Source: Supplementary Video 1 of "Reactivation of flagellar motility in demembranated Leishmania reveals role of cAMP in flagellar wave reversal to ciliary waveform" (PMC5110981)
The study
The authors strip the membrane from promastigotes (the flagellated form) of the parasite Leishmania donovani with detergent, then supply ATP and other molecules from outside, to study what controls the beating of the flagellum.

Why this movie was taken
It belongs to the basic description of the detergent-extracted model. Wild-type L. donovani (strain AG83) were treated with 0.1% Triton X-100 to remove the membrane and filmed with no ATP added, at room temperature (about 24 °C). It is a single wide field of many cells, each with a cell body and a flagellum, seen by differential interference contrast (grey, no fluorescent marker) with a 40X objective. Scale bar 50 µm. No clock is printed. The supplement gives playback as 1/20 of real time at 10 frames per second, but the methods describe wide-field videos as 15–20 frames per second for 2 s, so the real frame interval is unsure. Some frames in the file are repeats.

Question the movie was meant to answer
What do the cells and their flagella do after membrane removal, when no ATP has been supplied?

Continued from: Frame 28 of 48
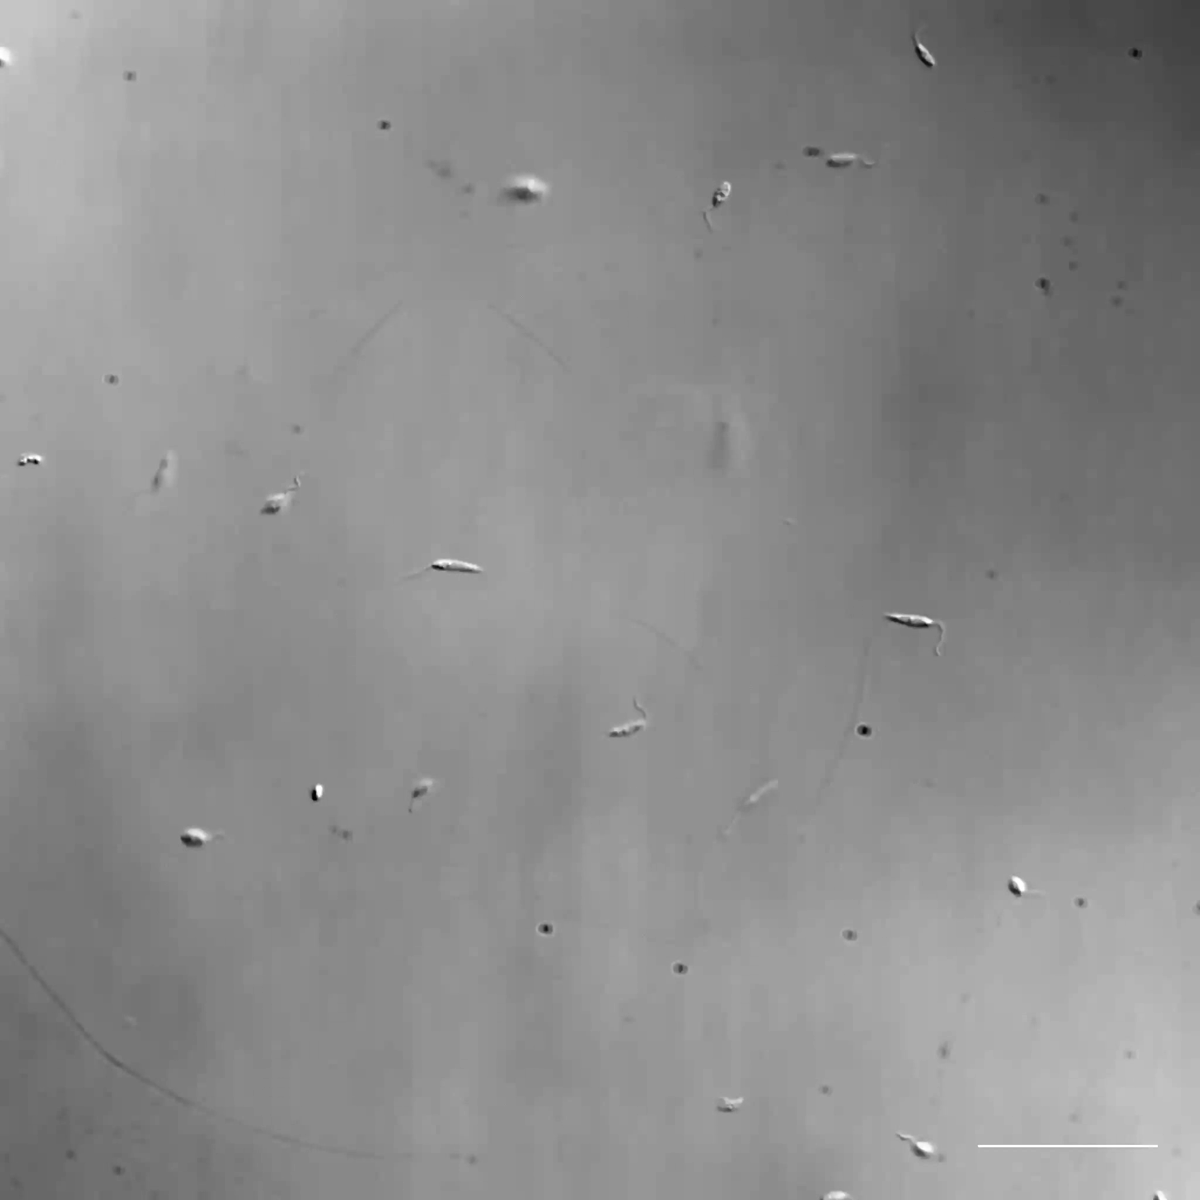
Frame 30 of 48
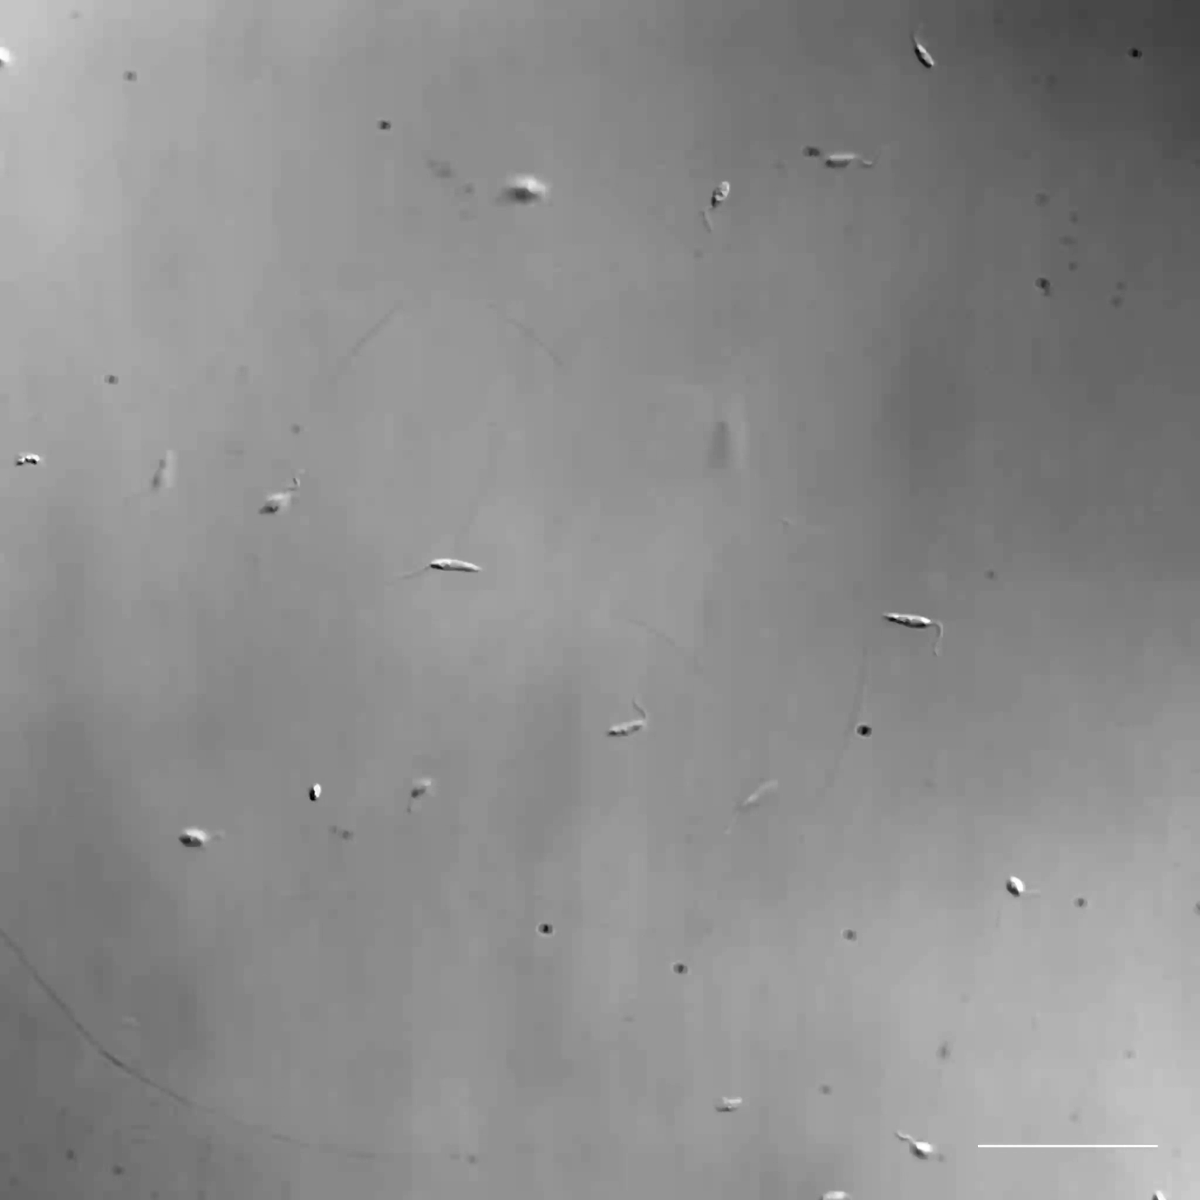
The extracted axonemes remain without a detectable beat. This interval offers only one new look, and in it the hooked spindle cell keeps the sharp bend next to its body, the kinked cells keep their kinks, and no flagellum shows a bend further along than before. Several spindle and ovoid cells, and the compact body with no visible flagellum, shift only about 0.3 µm without turning, so the drift is dying away and no cell adds movement of its own. Some faint outer flagella fade further, but compression or focus could do this and it does not show bending.

The continued inactivity also argues against a useful internal ATP supply. In the related *Trypanosoma brucei*, two adenylate kinases, enzymes that interconvert 2 ADP with ATP and AMP, are targeted to the paraflagellar rod (PMC4517888). If *Leishmania* retains similar enzymes after Triton, they are probably starved of ADP or too weak to sustain beating here. Whether dynein is only short of fuel or has been damaged still needs ATP add-back to decide.

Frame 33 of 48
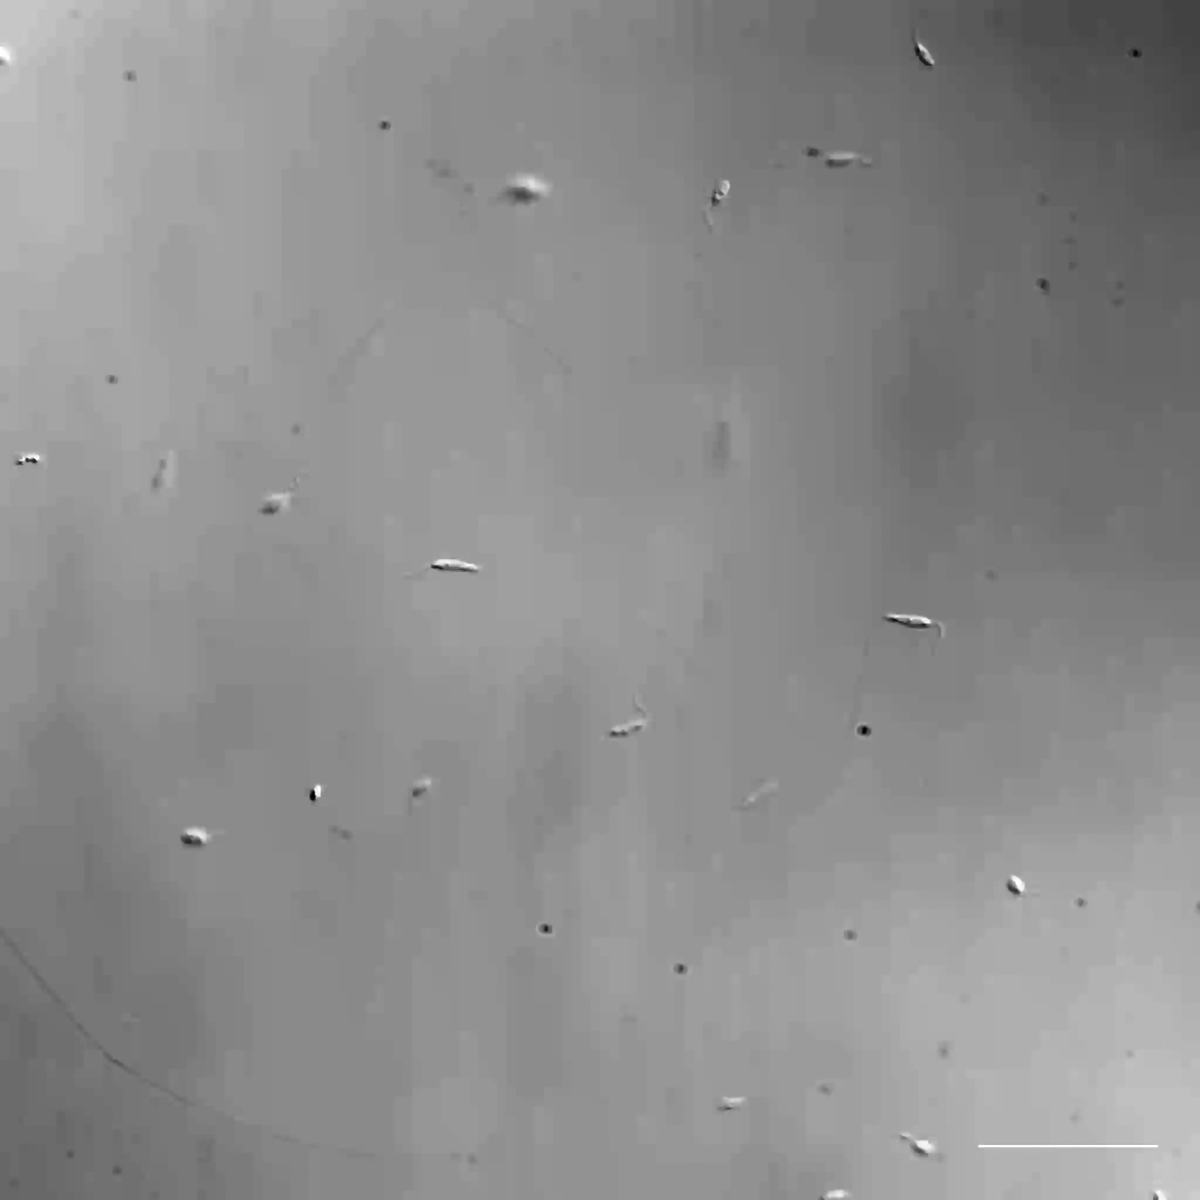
The extracted cells remain without detectable propulsion. The passive drift has almost stopped, with bodies shifting by only about 0.1–0.5 µm, near the limit of what can be measured, and no cell sets off along its own axis. With the fluid this quiet, thrust from any one flagellum should show most easily. But there is only one new view here, so even on the slower timing a cell swimming at 20 µm per second would have moved little more than 1 µm. The absence of such a step is useful but not decisive, and on the fastest timing this pause is too short to tell.

Several flagella lose their faint outer parts, including much of the hooked spindle cell's. They are probably not shortening or beating, because stationary background lines fade too, which points to compression. The visible base of that hook and the neighbour's kink stay in place. Detergent-extracted axonemes are also generally stable, and losing micrometres of doublet microtubules within a fraction of a second would be implausibly fast. Inactive dynein without ATP still fits best, but motion in the faded tips cannot be excluded, and what holds the bends remains open.

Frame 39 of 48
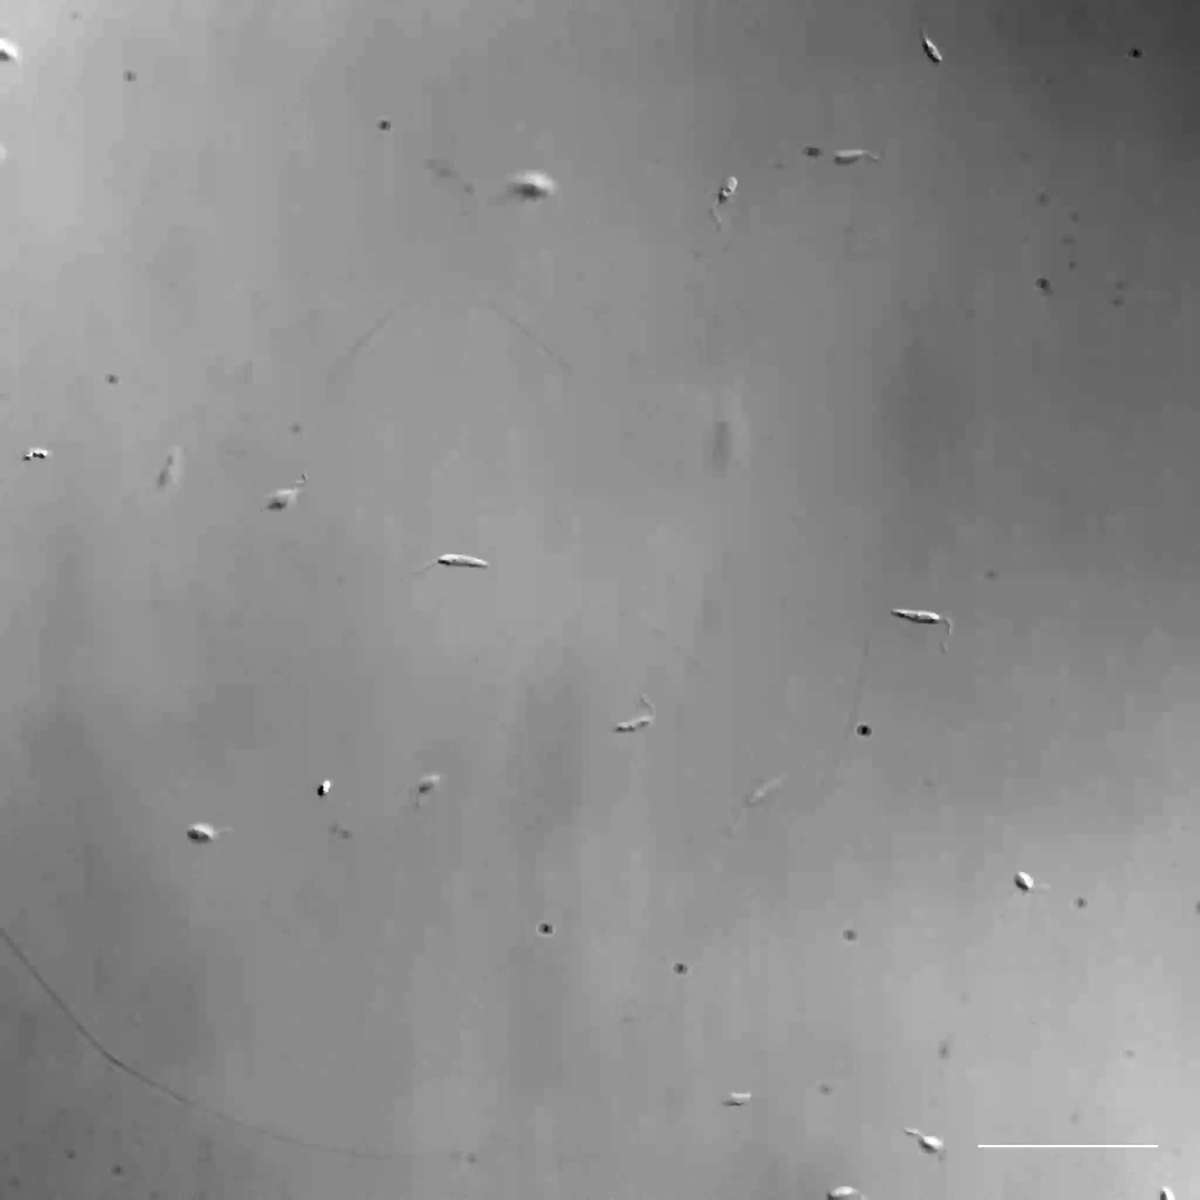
The extracted flagella are structurally intact but still not driving the cells. Outer parts that had faded are visible again: the hooked spindle cell's flagellum continues past its sharp near-body bend, and the neighbour's kinked flagellum is visible further toward its tip. Stationary background lines sharpen too, so the fading was an image effect, not axoneme loss. Motion while the tips were hidden cannot be excluded, but no travelling bend appears now.

Spindle cells, ovoid cells and the compact body without a visible flagellum are carried about 2 µm in one shared direction, whichever way their flagella point, without evident rotation. The cell beside the dark speck moves away from it, so the two are not attached.

The lack of flagellar jitter does not reveal whether dynein is in rigor. From measurements on other axonemes, even a relaxed one is probably too stiff for thermal motion to bend visibly over this length. ATP-starved dynein remains the simplest explanation, with damage not ruled out.

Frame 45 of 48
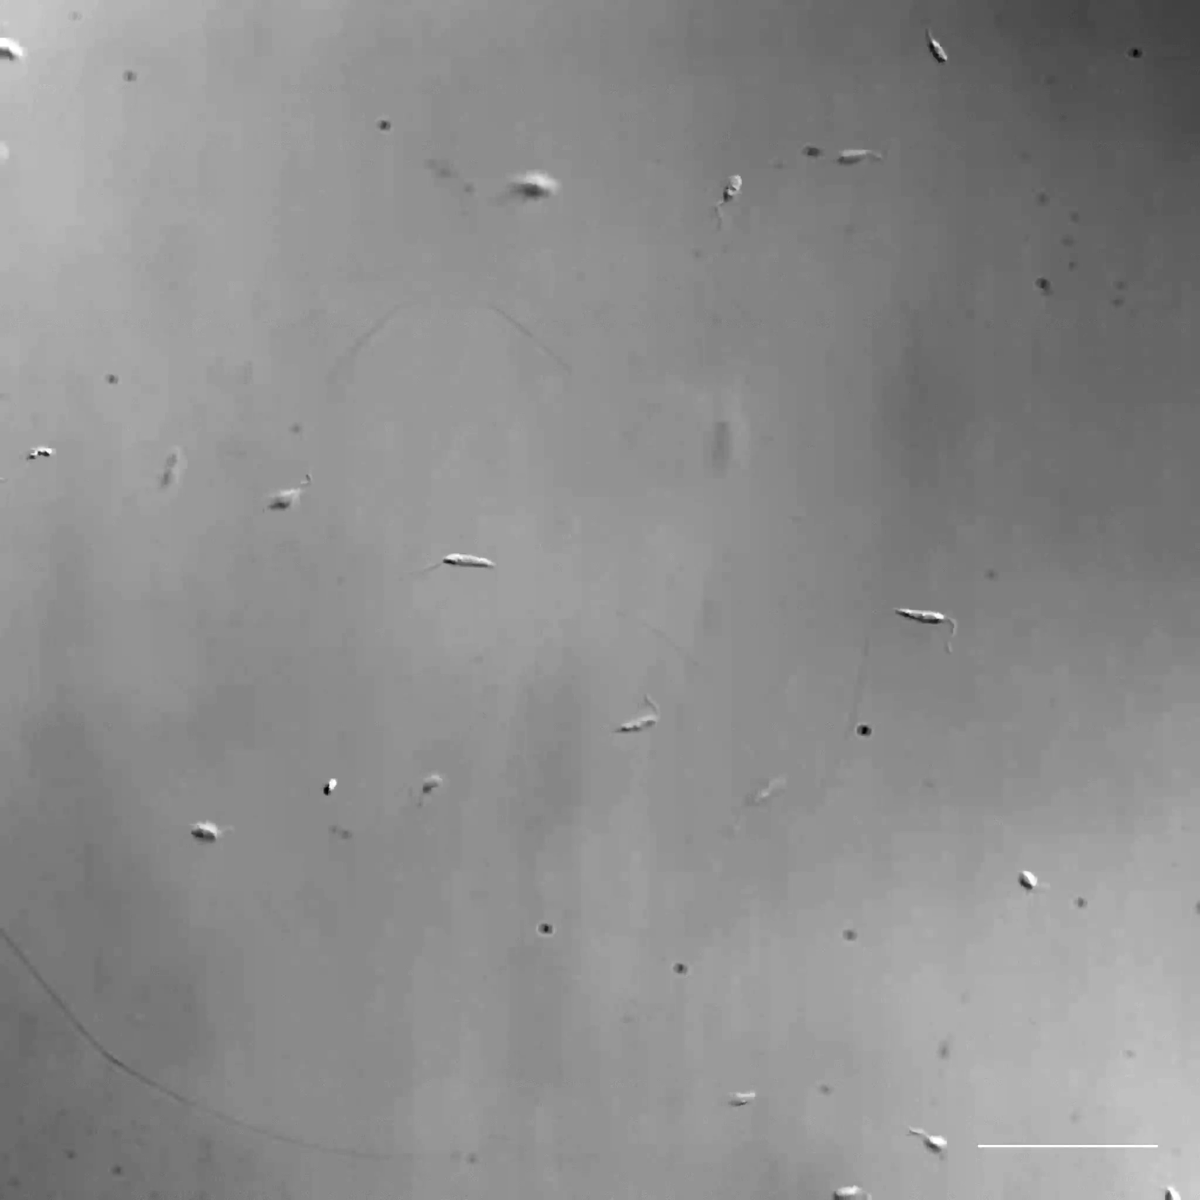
The extracted axonemes stay inactive and the cells do not swim. Spindle cells, ovoid cells and the compact body without a visible flagellum are all carried about 1.3 µm in one direction, whichever way their flagella point. The outer flagella of the central cell and the hooked spindle cell are clearer now. The first is still gently curved and the second still bent sharply beside the body, with no bend passing toward or away from the tip.

Each flagellum also keeps its angle to its cell body. Its base therefore still seems anchored, probably through the basal body and cytoskeleton that resist Triton, so the lack of thrust is unlikely to come from flagella detaching.

Removing the membrane evidently does not release a beat that runs without added ATP. Dynein without fuel remains the simplest cause. These cells offer a quiet baseline, but only adding ATP would show whether the motors still work and whether the bends are rigor or resting shape.

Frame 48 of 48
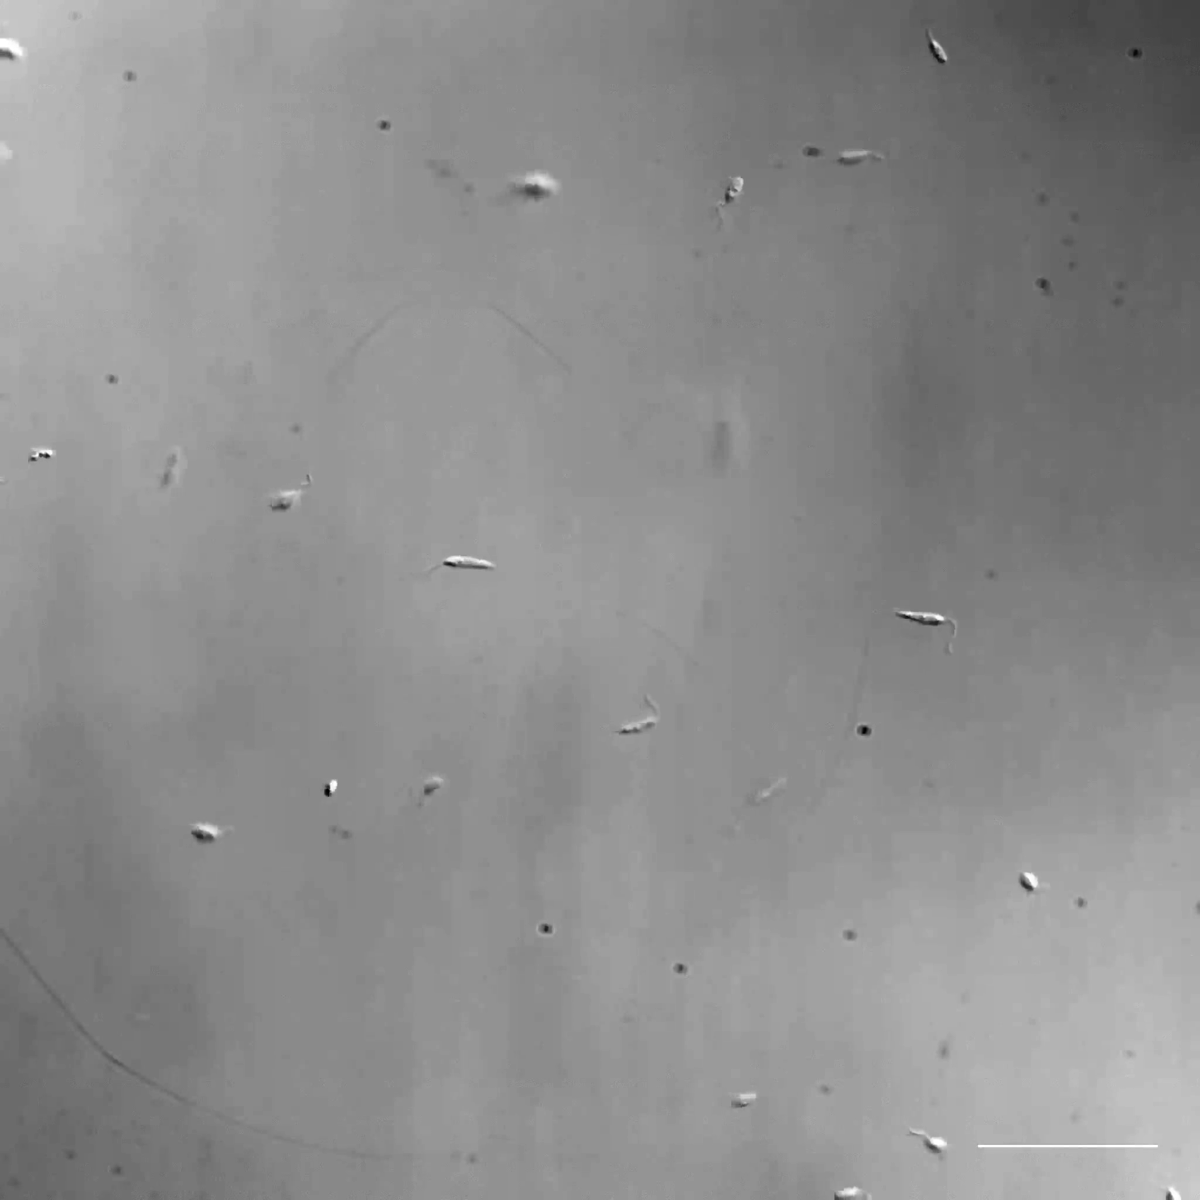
The extracted axonemes end the movie without a detectable beat. The hooked spindle cell, the kinked neighbour and the gently curved central cell keep their flagellar shapes, while cells and the compact body without a visible flagellum drift together by only about 0.5 µm. Over the whole record the central and hooked cells, whose flagella point opposite ways, have been carried the same distance to within about 0.5 µm, which leaves almost no room for thrust from either. One short spindle cell near the edge has slowly turned by about 14° with its flagellar base still curved, probably by passive tumbling.

Allowing for repeats, the record covers about two live-cell beats at the fastest timing and roughly twenty to thirty at the slower ones. Sustained normal beating is therefore very unlikely; rare, brief or very small movements could be missed.

Isolated *Chlamydomonas* axonemes did not beat below about 60 µM ATP, though added ADP lowered that threshold strongly (PMC8218302). Dilution through the opened membrane has probably taken residual ATP below whatever threshold applies here. Dynein would then stop cycling even though the flagella remain attached. The movie shows a quiet no-ATP baseline, but does not prove fuel loss over motor damage, or rigor over resting curvature. ATP add-back could test the motors.

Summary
The flagellum of a *Leishmania* promastigote bends when axonemal dyneins hydrolyse ATP and slide neighbouring doublets. Triton should open the membrane and let ATP wash out. The file contains about 18 distinct views. Allowing for repeats, they span about 0.1 s on the supplement's timing, or 0.9–1.3 s on the methods'. The slower timing is more plausible: in the companion movie of ATP-reactivated cells, with the same length and repeat pattern, some cells travel nearly 20 µm, which would mean almost 200 µm per second on the faster one.

Cell bodies and flagella stay attached. Through frame 18, flagella keep individual shapes: nearly straight, kinked or hooked beside the body. From about frame 28, some outer flagella fade, and stationary background lines fade too, pointing to compression. The hooked flagellum is partly recovered by frame 39, but several faint tips are not, including the upturned end beside the dark speck.

No travelling bend appears. Cells and a compact body without a visible flagellum are carried together, forward to about frame 23, partly back to frame 30, then forward again, about 9 µm net, whichever way their flagella point. An out-of-focus body moves about 7 µm, so the fluid probably flows rather than the stage moving. Lack of ATP probably stops dynein cycling; rigor cross-bridges or resting curvature could preserve the bends.

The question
After membrane removal without added ATP, the cells stay recognisably intact but show no detectable beating or swimming. Frames 1 and 18 show this best: oppositely oriented flagella keep their shapes while their cells share one drift, and their net travel still agrees within about 0.5 µm at frame 48. Most bodies turn only a few degrees; one spindle cell near the edge turns slowly by about 14°, probably passively. In the companion ATP-reactivated movie, flagella change shape from view to view and cells set off in different directions, so comparable beating would have been visible here.

The movie answers the descriptive question clearly for sustained normal beating, but only partly for rare, brief or tip-limited motion, because repeats, fading and uncertain timing limit the view. It does not itself establish why beating stopped. Two companion movies help: one extracted cell filmed at 200 frames per second keeps a fixed S-shaped flagellum for about 0.5 s, and extracted cells that begin immotile start beating after 1.5 mM ATP is added. The motors can therefore survive this treatment, which favours ATP depletion over general motor damage, though it cannot vouch for every cell here.

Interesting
1. Flagella stop in different shapes, some sharply bent near the base. Rigor dynein may trap phases of the last beat, or resting curvature may vary. The diversity is clear; the cause is uncertain. Filming cells through extraction, then adding vanadate with very low ATP to release cross-bridges, could test whether bends relax.

2. One ovoid cell appears to have two thin processes in frames 1 and 18, which move with it. It could be a dividing cell with old and new flagella, or one looped flagellum. The two processes are visible in several separate views before fading, but their identity is uncertain. Axoneme and paraflagellar-rod staining with basal-body counts could decide.

3. Slender and ovoid bodies coexist. Life-cycle stage, division or uneven swelling and corset damage could explain this. The difference is clear, though orientation may exaggerate it. Imaging the same cells before and after Triton, then staining tubulin, would separate prior shape from treatment. ATP add-back could show whether body shape predicts reactivation.

